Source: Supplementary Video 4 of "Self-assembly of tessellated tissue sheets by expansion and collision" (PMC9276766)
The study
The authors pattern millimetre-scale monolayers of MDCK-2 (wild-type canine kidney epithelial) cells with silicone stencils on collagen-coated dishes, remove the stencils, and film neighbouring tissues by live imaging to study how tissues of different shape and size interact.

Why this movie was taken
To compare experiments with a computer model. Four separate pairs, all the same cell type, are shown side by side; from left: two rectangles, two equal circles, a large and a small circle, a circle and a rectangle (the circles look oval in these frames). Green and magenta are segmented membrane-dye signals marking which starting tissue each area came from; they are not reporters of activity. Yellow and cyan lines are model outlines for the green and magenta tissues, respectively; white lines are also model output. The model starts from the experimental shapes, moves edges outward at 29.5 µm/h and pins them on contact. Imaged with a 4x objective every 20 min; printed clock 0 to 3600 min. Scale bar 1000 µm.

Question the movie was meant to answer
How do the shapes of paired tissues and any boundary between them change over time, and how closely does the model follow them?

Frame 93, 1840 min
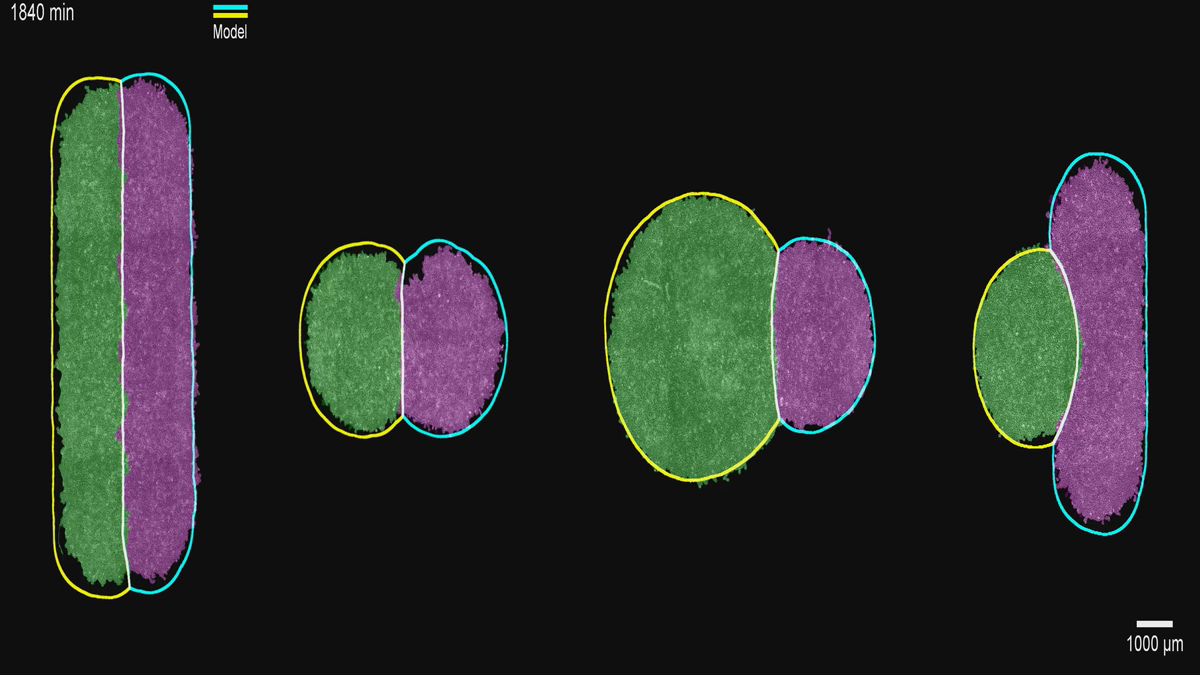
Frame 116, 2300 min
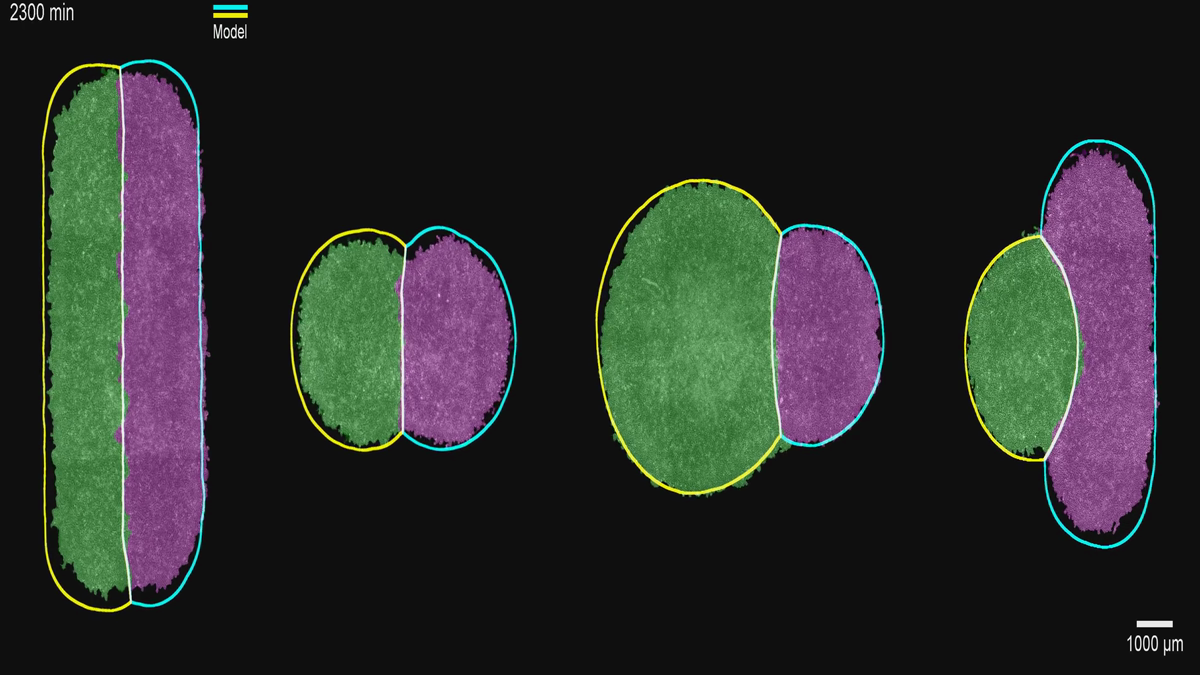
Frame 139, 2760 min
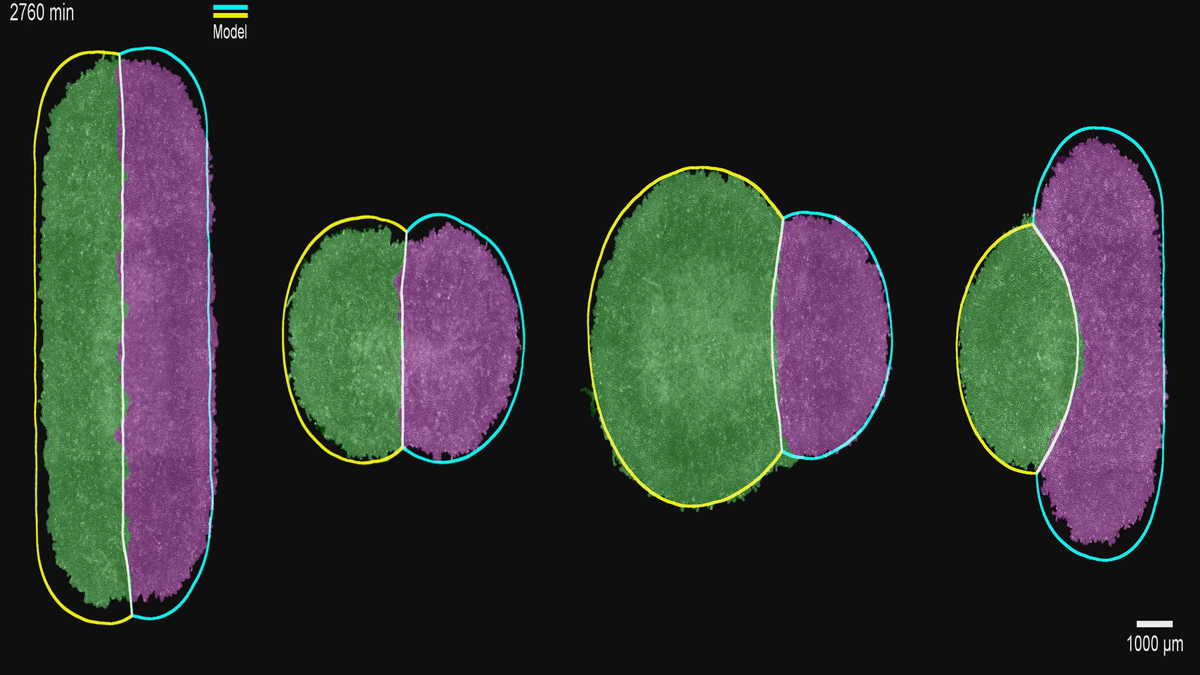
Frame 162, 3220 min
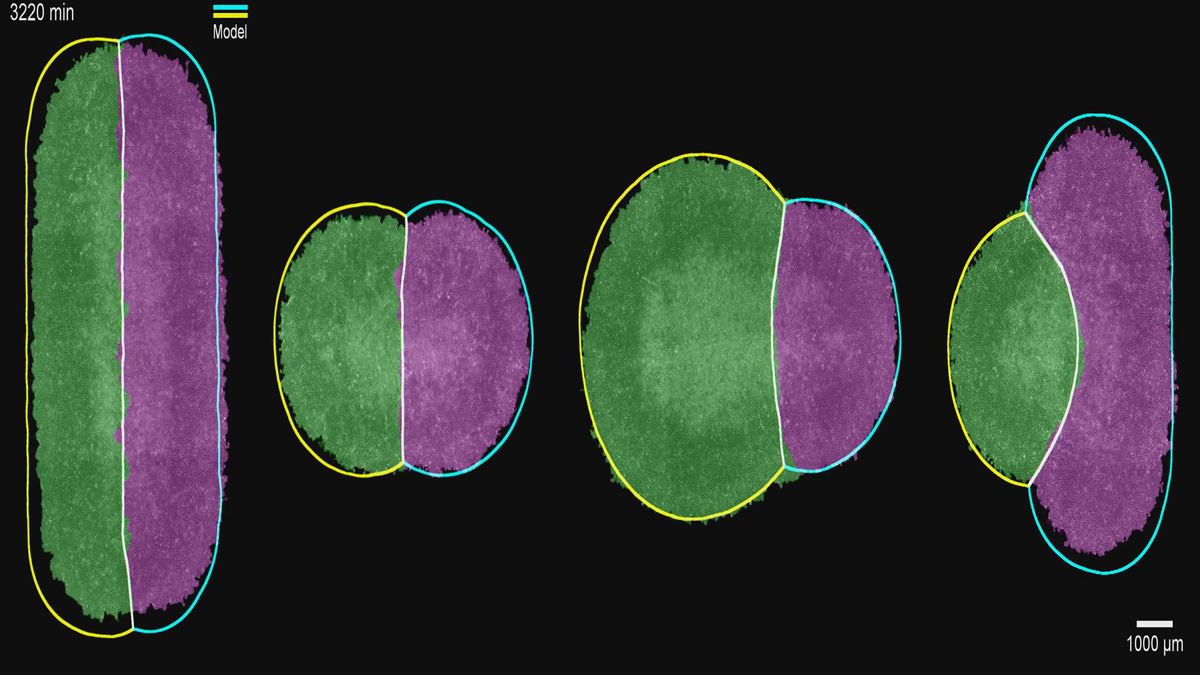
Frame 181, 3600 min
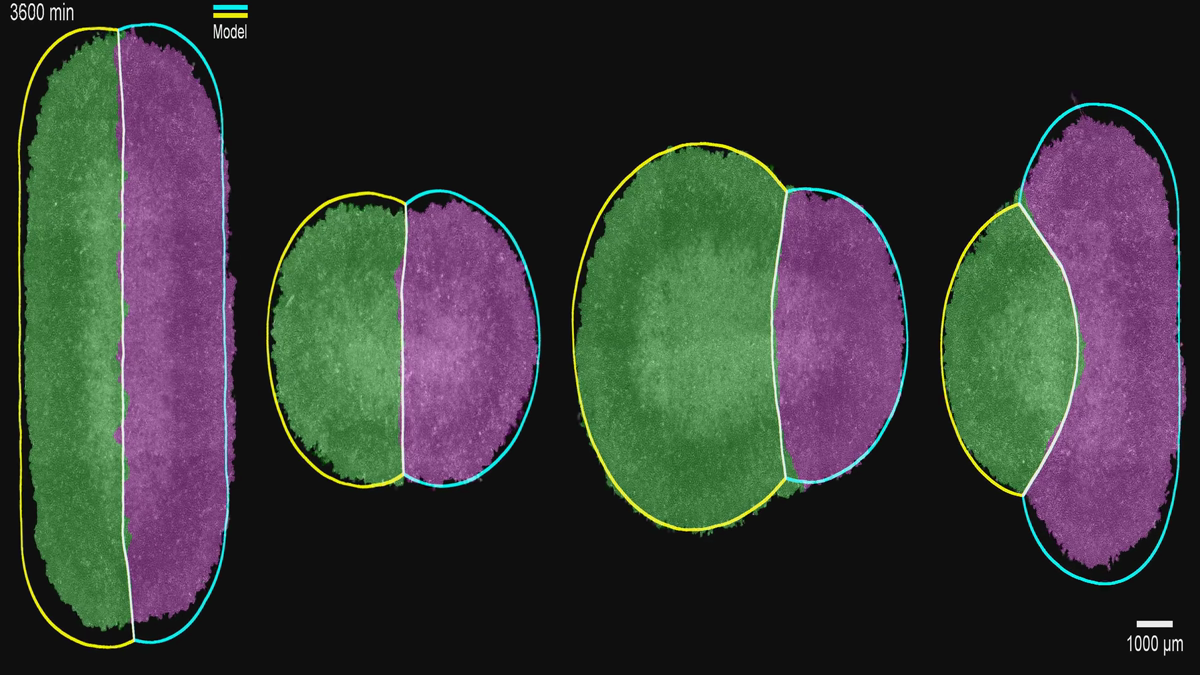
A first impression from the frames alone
Late bright zones roughly overlie the original stencil footprints, so tissues may keep a positional memory of their starting patch. Judged by eye, the large circle's bright core at 3600 min is close in size and position to the tissue at 0 min, and sits nearer the contact than the enlarged tissue's present centre. Bright zones in the other tissues also lie largely over their starting areas. Those areas are beside contacts simply because the contact margin moved little and the free margins moved far. This offers a different reading from packing against the contact: cells still on the original patch stay dense while the newly colonised rim is flatter. The tint is flat, so the change is in phase texture; illumination steps between tiles could mimic part of it.

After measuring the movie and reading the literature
Late bright cores spread; no footprint memory shown
In paired sheets of kidney cells, bright, probably crowded centres appear after about 30 hours and roughly overlie where each sheet began, but in all eight sheets they follow distance from the joined pair's open edge better than the starting outline, so a memory of place is not shown.

The first reader saw bright interiors late in the movie and proposed that each sheet remembers the patch on which it was seeded. Two decisive tests cannot be run here: isolated sheets from the same batch, and nuclear density at 60 h. What can be tested is where the brightness lies.

The bright interiors are real. They appear after about 1800 min and survive division by the 1800 min frame in eight of eight tissues. At 3600 min their centres lie nearer the starting centres than the present tissue centres, and the large circle's core resembles its starting disc (overlap 0.80, area ratio 1.10). In the other seven the overlap is 0.42-0.64.

The match in size is largely a matter of when one looks. Core area grew between 2160 and 3600 min in eight of eight tissues, though not steadily in three. In five of five circles the early core leaned toward the contact before its centre moved toward the footprint. In Video 3, where cells are visible, the bright zone ends about 0.5-0.6 mm outside the original edge in two of two circles.

A simpler map does better. Once sheets meet they share one free perimeter. At 3600 min distance from that perimeter explains more of the brightness than the initial outline in eight of eight tissues, and still does so when only ground inside, or only ground outside, the footprint is examined. It also beats the time since each spot was colonised. Equally new ground is brighter beside the contact in seven of eight. Evidence the other way: the maps are closely correlated, the ranking ties or reverses in some tissues at earlier times, and a small step remains at the footprint edge of the large circle.

The authors' nuclear counts for rectangle pairs agree: one dome of density widens over the fused centre and crosses the gap that was empty at the start (Fig. 2f). The same laboratory's earlier work on isolated circles reports dense, arrested cores in large tissues from about 30 h, and a memory of initial size, not position.

I infer that the zones are crowded epithelium deep inside the fused sheet; phase brightness is an imperfect proxy and no cells were counted. One loose end remains: on the free-facing side, two of eight cores end within 15 um of the footprint, and the large circle's edge barely moved late on. Six of eight do not show this. Across these four pairs this is mostly known behaviour, and footprint memory is not supported.

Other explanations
1. Positional memory of the stencil patch, such as conditioned matrix or cells that stay put (about 7%). For: centroids converge near the initial ones; 2 of 8 free-facing core edges sit at the footprint. Against: core area grows in 8 of 8, early cores are shifted to the contact in 5 of 5 circles, Video 3 cores extend beyond the footprint in 2 of 2, Fig. 2f is a single dome. Untested: matrix removal or cell tracking.

2. Time since colonisation (about 6%). An arrival-time map from the masks was tested: it did worse than free-edge distance in 8 of 8 tissues, also in ground outside the footprint. Frames were sampled every 120 min and the footprint itself has one arrival time, so the test is coarse.

3. Packing against the contact margin (about 3%). For: early cores lean toward the contact, and the contact side is brighter in 7 of 8. Against: equal-area overlap with contact distance was 0.25-0.41 in the 4 green tissues at 3600 min (magenta values partly cut off and not counted).

4. Shading, tile steps or dye as the whole cause (about 2%). Horizontal tile steps are visible and distort outlines, but the zones arise late and survive a ratio to the 1800 min frame in 8 of 8.

The remaining 2% is for causes not listed.

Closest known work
PMC7498264 (Heinrich 2020, opened) is nearest: same laboratory, isolated MDCK circles of 1.7 and 3.4 mm for 46 h. Large tissues develop a dense core with cell-cycle arrest at about 30 h, close to the onset here. Small tissues develop a transient central density minimum. Its memory concerns initial SIZE, not position. Measured flow plus uniform division reproduces the main density features.
What is left as new: only the image-based ranking, in four fused pairs to 60 h, of free-edge distance over initial outline. That is a minor extension.

PMC9276766 (source, opened): density dome in fused rectangles.
PMC13494834 (opened, passages only): mechanical memory of confinement pressure sets expansion size; not a positional core.
PMC7174381 (abstract only): colony growth under contact inhibition, model.
PMC4831833 (abstract only): edge speed depends on confining geometry.

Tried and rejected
- Distance to present centroid or to contact as predictor: weaker overlap than free-edge distance in the 4 green tissues at 3600 min (magenta output partly cut off).
- Arrival-time map: worse than free-edge distance in 8 of 8.
- First circle fit in Video 3 failed and its distance bins are not used. Refitted in a check (median residual about 1 px or less); only part of each circle is in view, so the initial radii are approximate.
- Intensity minima as cell counts: about 1,500 per mm2 on empty background, so not usable.
- Automatic free-facing edge jumps in some early frames when contrast is weak (pair-4 circle -573 um at 2640 min between +99 and +183), so only late values are used.
- Video 9: by eye no footprint-matched core; early end and segmented dye make it no test. Video 5: close crops cannot show footprints.

